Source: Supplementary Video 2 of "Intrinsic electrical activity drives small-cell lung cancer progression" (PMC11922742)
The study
The authors compare neuroendocrine and non-neuroendocrine small-cell lung cancer cells from mice and patients, using patch-clamp recording, calcium imaging and metabolic tests, and ask whether electrical activity matters for the tumour.

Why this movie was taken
It is part of the basic description of calcium signals in neuroendocrine cells, here in 3D culture. The cells are AD984LN_fl, a mouse line from a lymph node metastasis of a Trp53/Rb1-deleted tumour, grown embedded in Matrigel and filmed with a custom-built upright light-sheet microscope. They express the calcium sensor GCaMP6m (shown in grey, brighter when calcium rises). No stimulus is applied. The large panel appears to be the face-on view, and the strips on the right and below appear to be side views of the same volume; the black corner is empty. The related figure used 12 planes every 2.8 s, but it is not certain that this applies to this file. No clock or scale bar is visible; each distinct image appears about twice in the file.

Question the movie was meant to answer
Does calcium change over time in unstimulated cells in 3D culture, and if so, where and in what pattern?

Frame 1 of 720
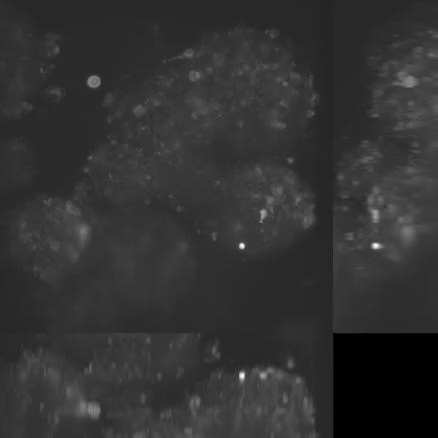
These neuroendocrine small-cell lung cancer cells have grown in Matrigel into several compact, rounded colonies, some pressed against each other, with a few single cells in the gel between them. Neuroendocrine cells of this kind are generally excitable: when the membrane depolarises, voltage-gated calcium channels can open and calcium enters, while release from the endoplasmic reticulum can add to it. Pumps and exchangers then bring it back down within seconds or longer. GCaMP6m reports that cytosolic calcium but is too slow to resolve single spikes reliably. With no stimulus given, the recording asks whether these cells raise calcium on their own, and whether they do so singly or together with their neighbours.

At the start most cells sit at a low, uneven sensor level, consistent with resting calcium, and no colony is lit as a whole. A few cells stand out: a small cluster inside the lower right colony, a compact, very bright body at that colony's margin, and a lone round cell in the gel with a ring-like signal. Any of these could be in a calcium rise, but could also simply express more sensor, and the compact bright body may be a dying cell with lost calcium control. Only change over time can separate these. Deeper colonies look dim probably because of light scattering or focus, so their dimness does not show quiet cells.

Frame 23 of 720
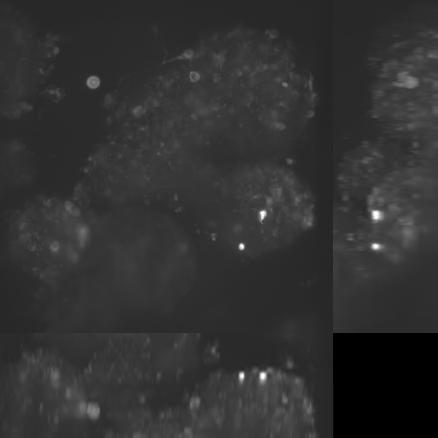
These unstimulated cells already raise calcium in two ways, in small groups and singly. At frame 7 an elongated cell or process on the upper colony's right margin and a patch of cells just inside it flare together for one distinct image and are back by 9. At 17 several cells along the lower right colony's inner flank, up to its upper part, do the same more weakly. Cells that rise and fall together this briefly probably share a depolarisation or a released transmitter.

A single cell, or a tight pair, inside the lower right colony then raises its calcium alone. It was moderately bright at the start, dimmed, and flared between frames 19 and 23, within about two distinct images, in both side views. Sensor expression cannot change that fast, so the brightness reflects calcium at least in part. A burst of depolarisation opening voltage-gated channels fits, although store release could look the same. Its neighbours stay near their earlier level.

A cell in the lower left colony also brightens modestly from about frame 19. The compact body and the lone round cell change little, which favours persistently high calcium or high sensor content; for the compact body, a dying cell remains possible.

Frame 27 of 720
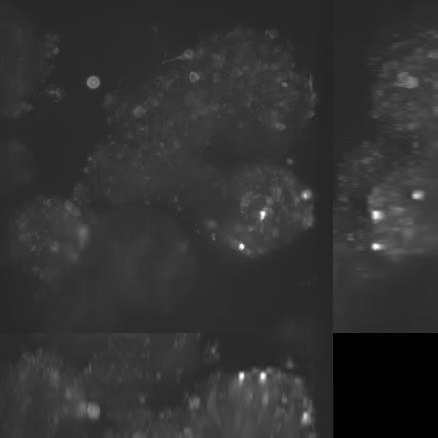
Many cells in the lower right colony have now raised calcium together, far more strongly than the small group at frame 17. Between frames 23 and 25, about 40% of the colony's visible area brightens at once, around and below the earlier flaring cell, and the side views show the signal reaching into the colony's depth. By frame 27 most have fallen back, leaving faint residual signal as pumps and exchangers presumably clear the calcium.

No travelling front is resolved, so the cells may share a depolarisation through gap junctions or respond to a released transmitter; a fast calcium wave between images is also possible. The first cell flared beforehand and stays bright, so it could be a trigger, but one sequence cannot show that.

The far side of this colony mostly stays low and the other colonies do not join, so coupling appears local. One cell at the far margin rises with the group and brightens further while the group declines, suggesting its own slower time course.

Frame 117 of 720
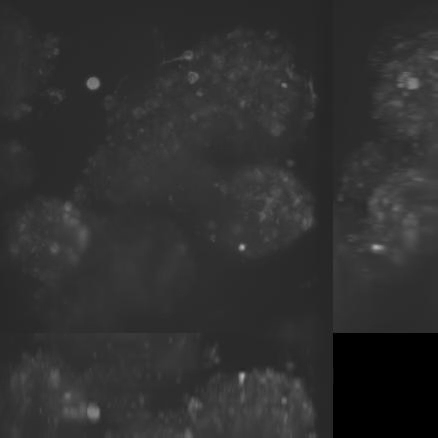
The upper colony keeps firing brief group calcium rises while the lower right colony goes back to single cells. Cells along the upper colony's upper edge brighten together at frame 53, a tight cluster in its left part at 79, and its right margin with much of the upper edge at 107. Each is mostly gone one distinct image later. The sets differ, so several groups within one colony seem able to fire separately; the margin structure seen at frame 7 takes part again at 107. No group rise occurs in the lower right colony.

There, the cell that flared before the group event dims from about 49, is near its surroundings by 81, rises again more weakly at 91 to 107 and is low by 117. Repeated rises show that it can restore low calcium, arguing against irreversible overload. Bursts of firing or cycles of store release and refilling could both do this. A cell just below it is bright from about 53 to 77, with a darker centre that probably marks a nucleus, and peaks as the first cell declines; a local signal or chance would both fit.

The far-margin cell is low again by 41. The slender process beside the lone round cell lights briefly at 103. The compact body slowly dims without pulsing; leaking or bleaching sensor, or falling calcium, could explain that.

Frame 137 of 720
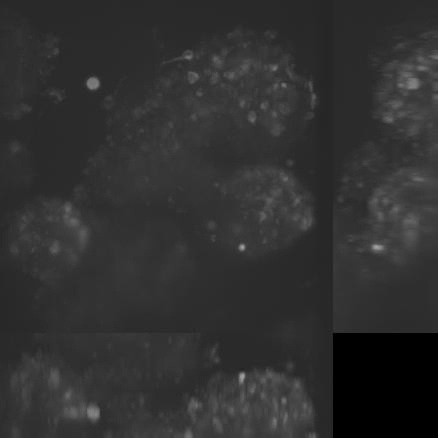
The upper colony fires its largest group calcium rise so far. Its cells stay low and nearly steady until frame 133. At 135 about a third of its right-hand part brightens, together with a small patch further left, and by 137 the cells are already dimming. Both side views show bright cells at several depths. The lone round cell and the compact body hold their level, so a change in illumination is unlikely. Earlier rises here involved smaller patches, so the groups that fired separately can also fire together.

The responding cells are scattered among dimmer ones, and the colony's lower left flank hardly changes. Either only some cells are excitable or coupled at this moment, or sensor level and light scattering hide others. No clear leading cell appears beforehand, unlike the lower right colony's event at 25, which weakens the idea that a visibly flaring trigger is needed. A shared depolarisation, a released transmitter or a fast wave all remain possible.

The lower right colony, close by, shows only a few separately brighter cells, so whatever synchronises the cells probably acts within a colony.

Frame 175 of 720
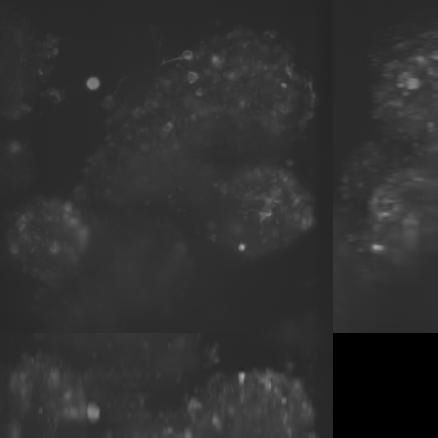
The upper colony's group calcium rise is brief: the cells that peaked at frame 135 are dim again by 139, so they clear calcium within about two distinct images. No further group rise follows up to 175, and activity returns to single cells.

In the lower right colony, the cell that flared first in this recording does so again between frames 151 and 157, holds through 163 and fades by about 171. A cell near the upper margin peaks around 162 and is low by 169. They overlap without their neighbours joining, so longer single-cell rises need not recruit the colony. Prolonged firing or store release could sustain them.

The slender structure in the gel beside the lone round cell lights again at 157 for one distinct image, brighter than at 103, probably a cell process with a short calcium transient. By 175 a jagged, branched signal appears where the flaring cell was fading, perhaps an irregular neighbour or processes between cells; local signal transfer is possible but unproven. One upper-colony cell also brightens then.

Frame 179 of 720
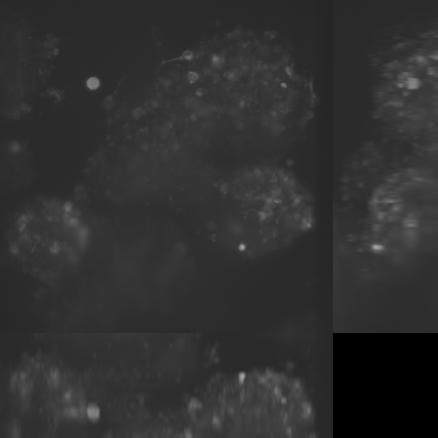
The upper colony fires a group calcium rise confined to its right-hand end. Between frames 175 and 177 a patch of cells there brightens together, and a thin, elongated cell or process along the outer margin brightens most; both side views show the signal. By 179 all are back near their earlier level, so these cells raise and clear calcium within about two distinct images. That speed favours a short shared depolarisation with calcium entry, though fast store release is possible.

This is largely the place that lit at frame 7 and part of what lit at 107, so the same set of cells fires again and again, probably because they are stably coupled or share an easily excited member. At 135 they were drawn into a wider rise. How far activity spreads may therefore depend on which cells are ready to fire. The marginal structure and the inner patch rise together across a dimmer gap, perhaps linked by unseen contacts or a released transmitter.

The lower right colony again does not join. Its jagged signal persists while a cell at its far margin brightens by 179. The single upper-colony cell bright at 175 has dimmed by 177.

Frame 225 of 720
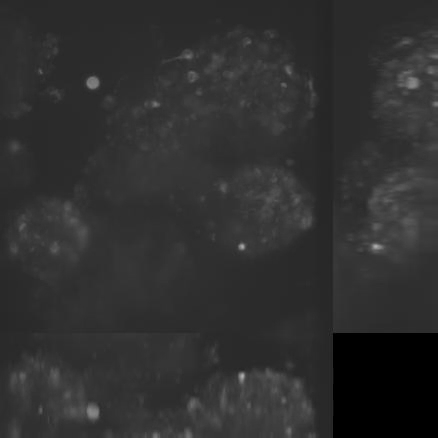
Calcium activity is again mostly single-cell and staggered, with one local group rise. In the upper colony, a small bright cell peaks at frame 193, is low by 195 and rises partly around 203 to 209. A tiny neighbouring spot appears with it, so the two may be coupled, or parts of one cell. At 201 several cells along the colony's upper edge brighten together and are mostly down by 203, much where the edge fired at 53; the small bright cell does not peak with them, so nearby cells need not be recruited.

Other cells sustain calcium longer. One on the upper colony's left flank rises from about 211 and persists to 225, and one on the lower right colony's inner margin brightens by 195 and stays raised. Prolonged firing or store release could do this. The lower right colony's far-margin cell that brightened at 179 rises again around 197 to 201, so it too recovers and re-fires. The slender process beside the lone round cell lights again at 187 and 205. The jagged signal in the lower right colony lingers to about 187.

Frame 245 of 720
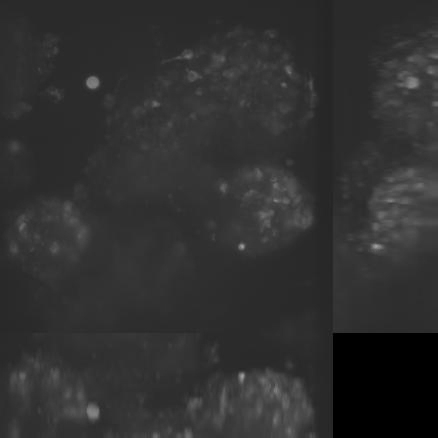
The lower right colony fires a massive group calcium rise, by far the largest so far. At frame 241 it is quiet; at 243 about 70% of its visible area lights at once, so strongly that the brightest cells saturate, and both side views show the rise through the whole imaged depth. By 245 only scattered cells and small clusters through the centre and upper part remain brighter. Nearly all these cells therefore raise calcium and clear most of it within two distinct images, which fits a shared depolarisation with calcium entry better than slow store release. The lone round cell and compact body hold steady, arguing against an illumination change.

Middle, upper and far parts fire as one, and only the inner flank and much of the lower margin stay low. After 25, when the far side stayed low, this shows that recruitment can extend to most of a colony. No obvious cell flares beforehand, so a visibly active trigger is probably not required. A fast wave between images or a released transmitter could look the same.

The upper colony fired separately at 227, at its right-hand end and marginal structure, much as at 177. Neither it nor the lower left colony joins at 243, so even a rise this large does not visibly cross the gel. The upper colony's left-flank cell stays raised.

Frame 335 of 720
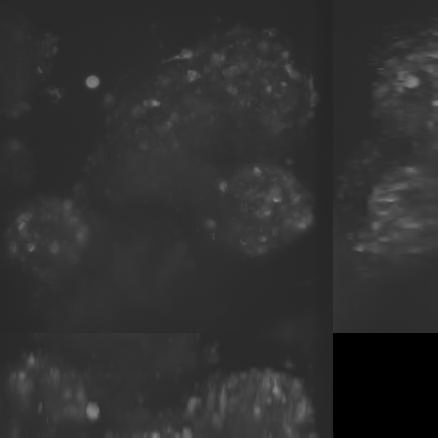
The compact body at the lower right colony's margin abruptly loses its signal as cells around it flare. It is still bright at frame 269. At 271 several cells touching it, one ringed around a probable nucleus, are bright together, and by 273 both they and the body are dark; the body stays dark through 335. After its slow dimming, this favours a dying cell that ruptured and lost its sensor, although detachment is possible. Dying cells are known to release ATP (PMC7698494), which could excite neighbours, but a spontaneous local rise that dislodged or merely coincided with the body fits too. Two other raised cells nearby had brightened before 271, so the loss did not cause their rise.

The great rise at 243 had cleared by 247, leaving a few cells brighter. At 289 a chain of cells or processes near the inner margin lights and soon dims.

The upper colony fires several small group rises: a left cluster at 283 and more weakly at 309, the upper edge at 303, and cells of its middle at 321, visible at several depths. Each has mostly gone one distinct image later. The left cluster overlaps the one at 79 and the edge cells those at 53, so the same local groups recur. The lower right colony shows no matching rise. A lower left colony cell stays raised from about 305.

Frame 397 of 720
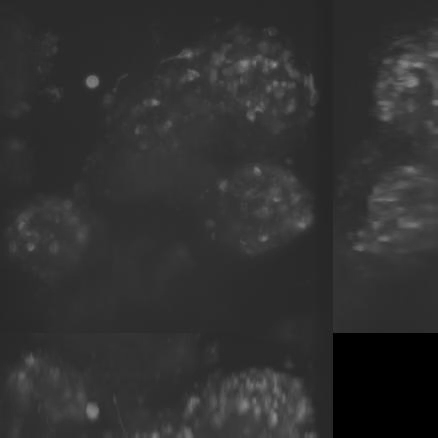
The upper colony fires a strong group calcium rise after a run of smaller ones in different places. A left cluster lights at frame 343, in the place that fired at 79. At 351 cells in the right-hand half brighten, and at 353 the rise widens to more cells around them and to the marginal structure, a hint of spread outward. The marginal structure fires again at 367 and 381, with few others, and at 383 a group in the left part follows. That order could be transmission across the colony or two independent events.

At 397 more than a quarter of the right-hand part is bright together, at several depths, and the marginal structure brightens only weakly. This part has been recruited often, so it probably holds well-coupled or readily excitable cells. No leading cell is resolved, so shared depolarisation, released transmitter and a fast wave all remain possible.

The slender process beside the lone round cell is lit at 311 to 315, 387 and 397. A side view shows it running through depth as a thin line, supporting a long cell process. It could carry a signal to the colony, but chance is equally likely.

The lower right colony again shows no group rise. A cell near its lower margin peaks around 345 and another near its upper margin briefly at 376.

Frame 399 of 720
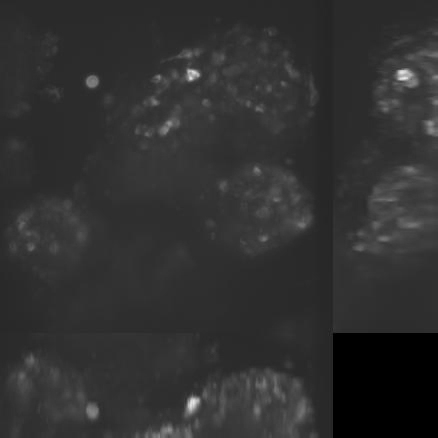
The upper colony's group calcium rise is not simultaneous: as the right-hand half recovers, cells in its middle and left part reach higher calcium. By 399 most right-hand cells and the thin marginal structure have dimmed, while one cell or tight pair near the middle becomes the brightest in the colony, clearly raised in both side views. A small cluster toward the lower left also brightens. Some of these cells were already modestly raised at 397, so they may have started together and peaked later.

This right-to-left order, within one distinct image, repeats the order of the smaller events at 381 and 383 and involves many more cells, so activity probably can cross the colony. Cell-to-cell depolarisation, a released transmitter or a calcium wave could carry it, but separately timed groups would look similar, and no continuous front is seen.

The slender process beside the lone round cell fades as the left part rises. The other colonies remain essentially unchanged, again supporting recruitment within a colony.

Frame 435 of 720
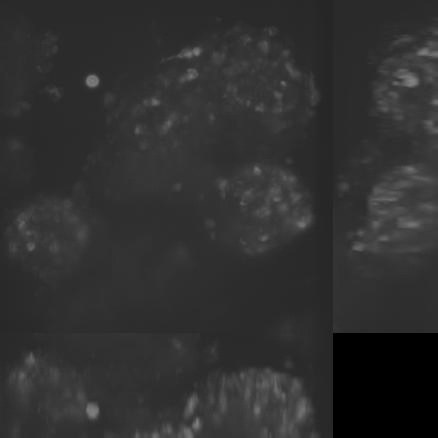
The upper colony soon fires another group calcium rise, so its cells regain excitability quickly after the strong one. The middle cell and the lower left cluster have dropped sharply by frame 405. At 415 the marginal structure and a few cells near it flare alone for one distinct image, and the rest of the colony stays low until 423. At 429 scattered cells through its right-hand half brighten, at several depths in the side views, and most have recovered by 431. This time the marginal structure does not brighten clearly, perhaps because it had fired recently, and the middle and left parts do not visibly follow. Right-to-left spread is therefore not an obligatory sequence. Cells recently active there may still have been refractory, or the drive may simply have been weaker.

Elsewhere activity stays local. A small group near the lower right colony's inner margin brightens at 429 and fades by 435; its overlap with the upper colony's rise could be chance. At 435 a small cell or process in the gel between colonies lights up, also in both side views, suggesting that contact within a dense colony is not needed for a rise. A cell with a tapering process on the upper colony's edge is also brighter than at 399.

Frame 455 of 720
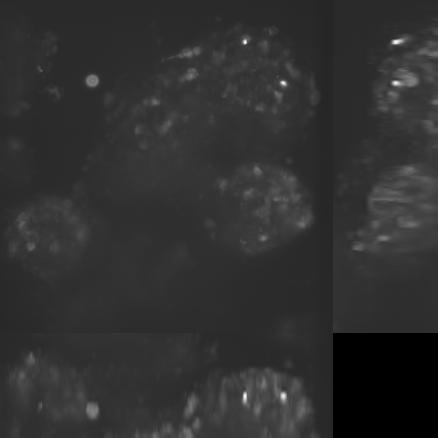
The lower right colony fires two strong group calcium rises that overlap but reach different ends of it. At frame 437 its middle, upper margin and inner part light together, including the chain at the inner margin, while the far side stays low; all but a few have recovered by 439. At 453 the middle and upper margin fire again, now with the far side, more strongly and deeper, while the inner part stays dark; by 455 it has recovered. A shared core can thus fire with either end. At 243 the core and the far side also fired together, so the active patch is not fixed. Cells that fire together probably share a depolarisation or a transmitter. The core's return within eight distinct images shows quick recovery, so refractoriness alone does not easily explain the dark inner part; weak contacts there are possible. Recovery this fast fits brief calcium entry better than overload.

Between them, the marginal structure of the upper colony brightens weakly at 439 to 441 and its right-hand part has a group rise at 445. The alternation could be chance.

Two small upper-colony cells then flare separately: one is bright at 449, low at 451 and 453 and bright again at 455; the other climbs and stays raised. Neither visibly recruits its neighbours. The small cell or process in the gel has faded.

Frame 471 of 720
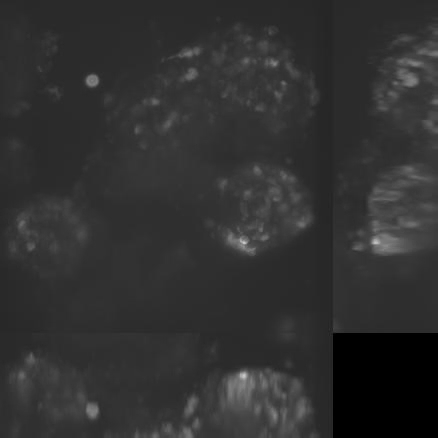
Cells at the lower right colony's lower margin raise calcium abruptly while the core that fired at 437 and 453 stays mostly low, so synchrony here can work in patches smaller than a colony. These cells are still low at frame 469; by 471 one round cell, with a ring of signal around a probable nucleus, and the irregular cells or processes around it are bright together. This margin last joined a large rise at 25 and barely took part at 437 or 453, so it may belong to a partly separate group. The side views place the signal mostly near the colony surface, fading with depth. A shared depolarisation fits, but the ringed cell could also have triggered the others between images.

In the upper colony, the two small flaring cells behave differently. The one nearer the outer edge is low by 457, while the more interior one declines by 461 and flashes again only at 465, without visibly recruiting neighbours. Repetitive firing or store release could do this. A few right-hand cells there brighten modestly at 471; their overlap with the other colony's rise may be chance.

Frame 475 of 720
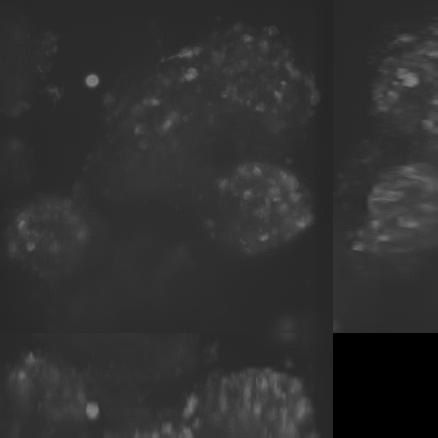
The lower right colony's next group rise comes one distinct image later and is centred on the cap at its upper margin, just as the lower margin recovers. At frame 473 the cap's cells brighten together, most strongly deep in the colony, while the ringed cell and its neighbours have almost returned to their earlier level. Weaker, diffuse signal covers most of the middle, partly perhaps from blur. The cap also fired at 243, 437 and 453, so it belongs to the readily recruited core and is not a new patch. By 475 it has recovered, with slight residual signal at its upper right edge. Rises this brief favour short depolarisations with calcium entry over slow store release.

The rise at 471 was shallow and at the opposite end, so activity may have crossed from the surface of the lower margin to the depth of the cap through the dimly raised middle. No clear front is seen; a fast wave, a deeper route or two independent events all fit.

The upper colony does not join although the cap faces it, and its modest right-hand rise has faded by 473, again suggesting that the gel isolates colonies.

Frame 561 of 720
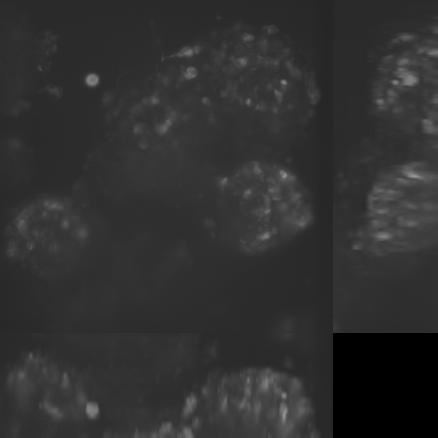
The lower right colony shifts from brief group firing to longer, single-cell calcium rises, while the upper colony keeps firing small groups. One cell in the cap that fired at frame 473 begins to brighten by about 504, is strongest around 521 and remains raised at 561, and both side views show it. Its neighbours do not follow, so even a long rise within a recently synchronised patch need not recruit it. Prolonged firing or continued store release could sustain it, as could slow calcium clearance in this cell. A cell deeper in the colony also brightens at 504 and 518, then weakens.

In the upper colony, a few cells near the right end brighten at 493, and at 511 a group in the middle of the right-hand half rises for one distinct image, weaker than at 429 but among largely the same cells. The slender process beside the lone round cell lights again at 477 and 485 to 487.

The lower left colony, mostly quiet so far, is more active: cells along its upper edge are raised by 532, and by 561 another inside its right half has joined them, while two cells on its left side have dimmed. This staggered change suggests individually active cells. The lower right colony shows no group rise in this interval.

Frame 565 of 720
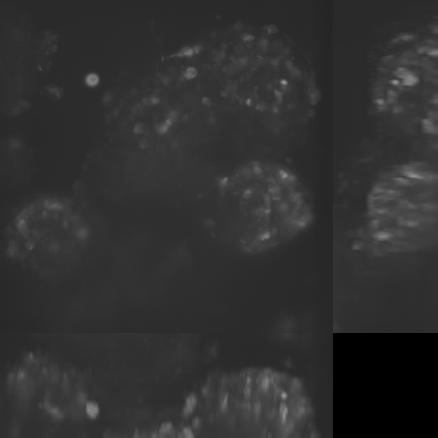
The cells show only small, separate calcium changes here, with no new group rise. In the lower left colony, the cell inside the right half that was raised at frame 561 has dimmed by 564, and so has a cell in the middle of the upper colony. Both recover while many neighbours hold their level, which fits individual cells ending a burst of firing or store release and clearing calcium, although their rises could have been winding down already.

The raised cap cell in the lower right colony, the small bright cell in the upper colony and the tapered cell on its edge stay lit, so these cells sustain or clear calcium on a slower time course.

At 563 every colony and the steady lone round cell blur out together, then return in place. This is almost certainly a momentary loss of focus, not a collective fall in calcium, so activity at that moment cannot be read.

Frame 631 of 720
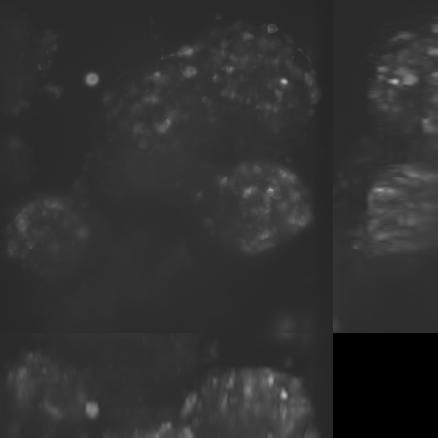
The upper colony fires repeated small group calcium rises in different places, while one of its small cells flares over and over. Cells along the upper edge near the tapered cell rise at frame 571; the middle of the right-hand half at 581, then the marginal structure at 583; the right end at 595, with a thin process along the edge; the middle again at 601; the left cluster at 605; the right part at 627; and weakly the right margin and a spot on the left at 631. Each lasts about one distinct image. The left cluster is largely the one that lit at 79 and 343, so these local groups keep their membership over the recording.

The small cell brightens sharply at 567, is low by 571, and is bright again at 585, 591, 605 and 627, with only partial recovery between. It sometimes peaks during a group rise elsewhere in the colony and often does not, so it seems to follow its own rhythm. Bursts of firing, or cycles of store release and refilling, fit better than irreversible overload.

In the lower right colony the cap cell, raised since about 504, has largely faded by 631, so its long rise is reversible. Two cells in the colony's upper middle brighten by 620 and more by 631; contact between them could link the rises, but chance is possible. The lower left colony quietens.

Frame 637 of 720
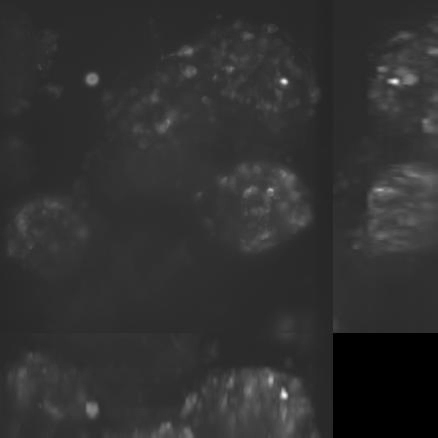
The lower right colony fires a group calcium rise that moves through it, the clearest sign yet that activity can pass between its parts. At frame 633 the middle fires strongly, with the nearby cap, and both side views confine the signal mainly to near-surface cells. By 635 the middle has lost much of its signal, while the cap stays raised, deeper cells have joined and a thin process lights at the inner margin; by 637 most have recovered. The far side stays low throughout. Spread from shallow middle to depth, through depolarisation, transmitter or a calcium wave, fits this order, as it did from 471 to 473, where the shallow signal also came first. Separately timed patches remain possible.

The two upper-middle cells raised beforehand sit at the edge of the first patch and stay lit afterwards, so they could be triggers, but may simply be active independently.

The upper colony's small flaring cell climbs again by 637.

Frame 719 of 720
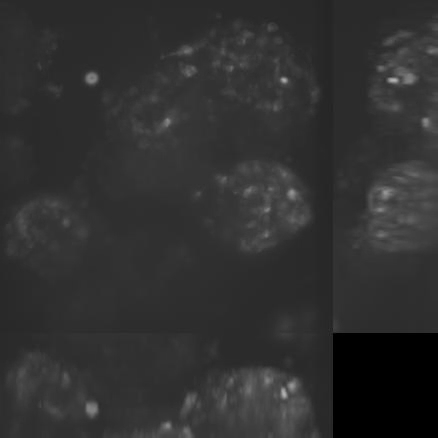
The cells end the recording still raising calcium, singly and in small groups, so unstimulated activity persists to the last moments. The upper colony's small flaring cell dims from its peak at frame 637, is low by about 665, rises at 675, is low again around 693 and 705, and is bright from 713 to 719. This continued recovery and re-firing fits bursts of depolarisation or store cycling.

The upper colony also fires brief group rises: its left cluster at 709, with the slender process beside the lone round cell lit in the same image, and the middle of its right-hand half at 713, with a weaker rise there at 695. The cluster is the one that fired at 605, so its cells stay linked.

In the lower right colony, the last bright cell from the group rise recovers by 651, the inner-margin chain lights at 665 and fades by 678, and at 717 to 719 a cell toward its outer side flares alone, also raised in both side views. A small body in the gel beside this colony lights at 677 to 679, again showing that dense packing is not required. In the lower left colony a cell in the right half stays raised from about 675, and one near the lower edge flares at 717 for one distinct image.

Across the movie, single-cell rises of varied duration alternate with brief, local group rises; voltage imaging or channel block would be needed to separate electrical from store-driven causes.

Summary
These neuroendocrine tumour cells raise and clear calcium without any stimulus, in two modes. Single cells rise and recover on varied time courses, from brief flares (frame 23) to long elevations (a cap cell in the lower right colony, about 504 to before 631). Neighbouring cells also rise together, usually for one or two distinct images. The lower right colony does this rarely but strongly, at 25, 243, 437, 453, 471–473 and 633–635, with small rises at 17 and 271; at 243 about 70% of its visible area fires at once. The upper colony fires smaller groups more than twenty times, from 7 to 713. Recovery this quick suggests short depolarisations with calcium entry, as expected of cells known to carry voltage-gated sodium and calcium channels (PMC2361510), though fast store release is possible. Gap junctions or a released transmitter could link the cells. Some rises seem to pass on, from right to left at 397–399 and from shallow to deep at 471–473 and 633–635. The lower left colony shows mainly single-cell changes. A compact body, probably a dying cell, loses its signal between 269 and 273, as the cells touching it flare.

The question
Yes: calcium changes over time in these unstimulated 3D colonies, and the movie shows this clearly. Cells brighten and recover while the lone round cell stays nearly steady, arguing against changes in illumination. Activity takes the form of scattered single-cell rises plus brief local group rises, each confined to one colony; no rise is seen to involve every colony. In the upper colony's right-hand part the early group rises (7, 53, 107, 135, 177, 227) come 28 to 54 frames apart, without a strict rhythm.

The pattern is only partly answered. The time base is uncertain, so rates in seconds cannot be given, and most rises appear within a single image, so travelling fronts are not resolved. Nor can the movie show whether electrical activity drives the calcium, or whether non-neuroendocrine cells differ.

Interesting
First, group rises reuse the same cells in changing combinations. The upper colony's left cluster recurs from 79 to 709 and its right end with the marginal structure at 7, 177 and 227. In the lower right colony the cap and middle fire with the far side (243, 453) or with the inner part (437). Stable local coupling with variable spread could explain this. I am confident of the recurrence, less of the cause. Faster volumetric imaging with gap-junction or transmitter-receptor block would test it.

Second, one small upper-colony cell repeatedly rises and recovers (449–465, 567–719) on its own rhythm. It could be intrinsically active but weakly coupled. The repetition is clear; the mechanism is unknown. Patch-clamp with calcium imaging, then tetrodotoxin, calcium-channel block or store depletion, could separate firing from store cycling.

Third, the compact body disappears just as the cells touching it flare (271). Dying cells can release ATP (PMC7698494), so it may have excited its neighbours, but this is one event and could be chance. Blocking purinergic receptors, or killing single cells with a laser, would test it.

